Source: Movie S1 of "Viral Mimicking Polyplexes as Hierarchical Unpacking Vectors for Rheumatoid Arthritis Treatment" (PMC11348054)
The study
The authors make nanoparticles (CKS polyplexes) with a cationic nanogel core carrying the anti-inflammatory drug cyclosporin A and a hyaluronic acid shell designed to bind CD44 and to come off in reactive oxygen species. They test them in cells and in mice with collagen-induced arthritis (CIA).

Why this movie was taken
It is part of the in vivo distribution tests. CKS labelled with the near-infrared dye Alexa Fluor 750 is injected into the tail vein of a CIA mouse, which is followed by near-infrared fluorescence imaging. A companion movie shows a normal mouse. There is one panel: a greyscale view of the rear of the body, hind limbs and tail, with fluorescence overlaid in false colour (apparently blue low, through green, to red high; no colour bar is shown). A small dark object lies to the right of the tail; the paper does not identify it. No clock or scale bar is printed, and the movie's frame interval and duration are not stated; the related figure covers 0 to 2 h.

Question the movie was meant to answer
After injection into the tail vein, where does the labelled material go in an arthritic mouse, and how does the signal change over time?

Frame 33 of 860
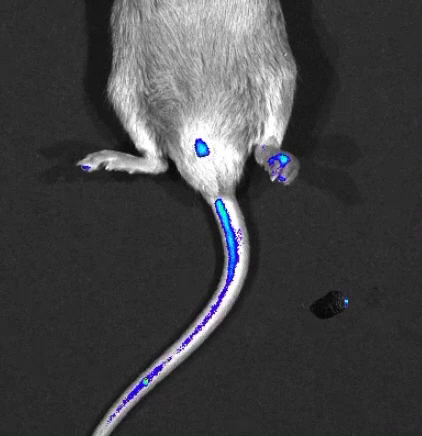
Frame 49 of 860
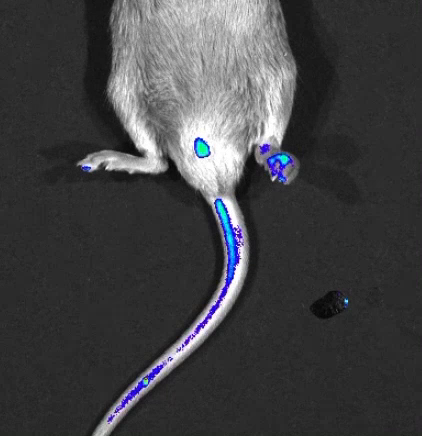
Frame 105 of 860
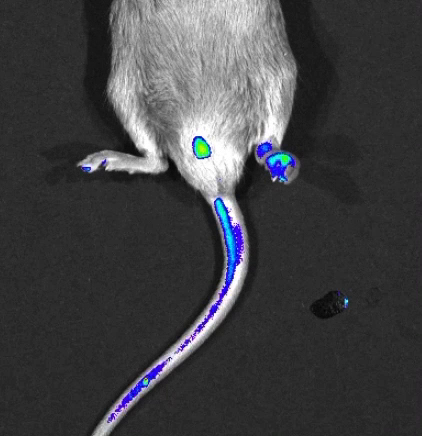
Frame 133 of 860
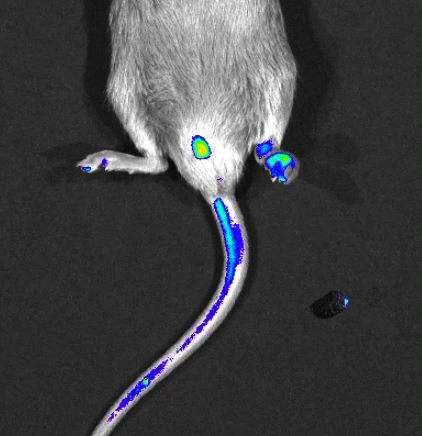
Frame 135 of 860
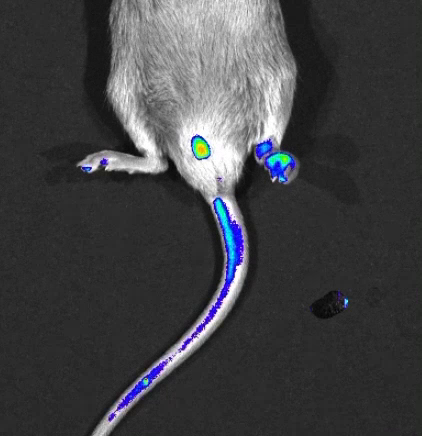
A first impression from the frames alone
The two feet follow opposite late courses. Seen: the strongly labelled foot is already bright by frames 33-105, is at its strongest around frames 319-469, and then its peak shrinks and weakens. The other foot starts as a digital spot and keeps filling to the end. A uniform brightening, bleaching or display change cannot make one foot fall while the other rises. Inference: leakier, more inflamed vessels would both fill and empty faster, which would suit reversible exchange better than tight binding of all the dye. Unequal blood flow or a slow posture change is also possible. The strong foot is viewed nearly end-on and the other from the side, so their absolute brightness is not comparable, but their time courses largely are.

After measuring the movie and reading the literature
One arthritic foot dims while other keeps brightening
In one arthritic mouse given glowing nanoparticles, the hind foot that lit up first passes its peak and fades slightly while most of the other foot goes on filling, but a toe of that slower foot also fades and the cause cannot be told from this movie.

The cause cannot be tested here: the movie's mouse has no paw scores, no labelled-carrier blood curve, no inert tracer and no replicate. What is seen is 1 of 1 arthritic mouse.

The observation holds, with a correction. The foot on the right of the picture fills early, plateaus around frames 345-541 and declines; the other climbs to the last frame. Late trends across display steps are rho -0.91 and 1.00. By pixel, 668 of 1057 in the right foot fall by more than 2% and 144 rise; in the left 456 of 480 rise and 14 fall. The right foot's loss is modest, about 2% at the heel, 6% in the metatarsal region and 14% at the toes.

Side is not the whole story. A toe is the first labelled spot on the left foot; it peaks near frame 309 and fades while the rest of that foot fills. Right toes also peak before the rest of their foot.

Posture does not explain this: outlines stay within 0.2 pixel. Neither does one gain change, as signs are opposite within a frame. But a bloodless dark object brightens by 10%. If that is drift, the right foot truly falls by about 13% and the left pad and tail base hardly rise, while the left mid-foot still gains 22%. At matched brightness the right foot falls and left foot and tail rise, which weakens but does not exclude photobleaching. The normal mouse shows only faint late signal in one foot, so cannot test the effect.

My reading is unequal delivery, leak and clearance (about 0.55). Evidence against it: within each foot, early arrival hardly predicts early peak (rho 0.35 and 0.15), and nothing shows labelled carrier leaving the blood; the paper's plasma drug peaks at 48 h, though that is cyclosporin and not the dyed polymer. That the early foot is more inflamed is untested (0.2); limb position or anaesthesia could do the same. Reversible exchange against tight binding is also untested. Paws dissected at 24 h in the CKS animal are strongly labelled, with dark toes, so a small early fall may precede retention. CK without its shell also labels paws at 2 h.

The paper shows stills but, in the passages read, does not discuss unequal feet or a peak; Fig 6 compares treatments, not sides. Nearest known is liposome uptake in proportion to swelling (PMC8869739). What is left is one unreplicated pair of opposite courses, probably ordinary tracer kinetics.

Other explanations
1. Upward instrumental or display drift plus real clearance. For: object +10%, tail base, tail, scrotum and left pad rise together; after division the left pad is 1.08 and tail base 1.05. Against: left mid-foot stays at 1.22, 255 of 255 pixels rising, and the right foot falls more. The object may itself change. Probability that drift contributes, 0.35; as sole cause, under 0.03.
2. Posture change. Against: outlines fixed. Rotation within an unchanged outline not strictly excluded. 0.05.
3. Photobleaching revealed once filling stops. Against: at matched brightness the right foot falls while left foot and tail rise, but these may still be receiving dye. For: a foot at plateau would show bleaching first. Not excluded; 0.1. My earlier use of the tail as a brighter control is withdrawn: the tail is not as bright as the right foot's hottest pixels.
4. Unequal flow from limb position, cooling or anaesthesia, without unequal inflammation. For: the normal mouse's feet are also unequal, with the opposite foot labelled. 0.3, overlapping the main explanation.
5. Release of CD44-bound carrier or of dye fragments. Nothing here separates bound, free and shed dye. Unshelled CK also labels paws at 2 h ex vivo, so early signal need not be CD44 binding. Untested; 0.15.

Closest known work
Nearest: PMC8869739 (opened). Labelled liposomes in CIA mice reach joints within 30 min, stay 72 h, and accumulate in proportion to paw swelling regardless of folate targeting. Same: uneven paw uptake not set by the ligand. Differs: 30 min then daily images. Left as new: two hind feet of one mouse going in opposite directions within the (apparently 2 h) series, n=1.
PMC1065321 (opened): inflamed versus opposite ankle; untargeted dye washes out before folate probe. Paired ankles, but hours to days, and both ankles decline.
PMC9331249 (opened): in human hands fingertip signal is early and physiological, RA joints most noticeable early, other tissue later. ICG, human.
PMC3978726 (opened): nail-fold readout falls from 20.8 to 10.7 x10^3 over three 2-min phases in RA hands. Digit tip declines early; ICG, human.
PMC9613905 (opened): labelled antibodies peak in paws at 24 h or 48-72 h; group averages.
PMC6651725 (opened): symptomatic joints brighter than non-symptomatic at 3 h; no minute-scale course.
In the passages read, none reports one hind foot falling while the other rises.

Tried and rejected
Whole-foot movement: no meaningful late shift. A single gain or display change: rejected as sole cause by opposite signs in the same frames, before and after correction by the reference object, divided or subtracted. Splices: late trends are monotonic across the regular display steps. Early-arrival-equals-early-peak rule by pixel: weak, not supported. First 'pellet' and 'bg' boxes in a check were misplaced (the bg box caught the object); redone in checks. Time calibration from Fig 5a stills abandoned. No rates fitted, because the data are thresholded false colour.

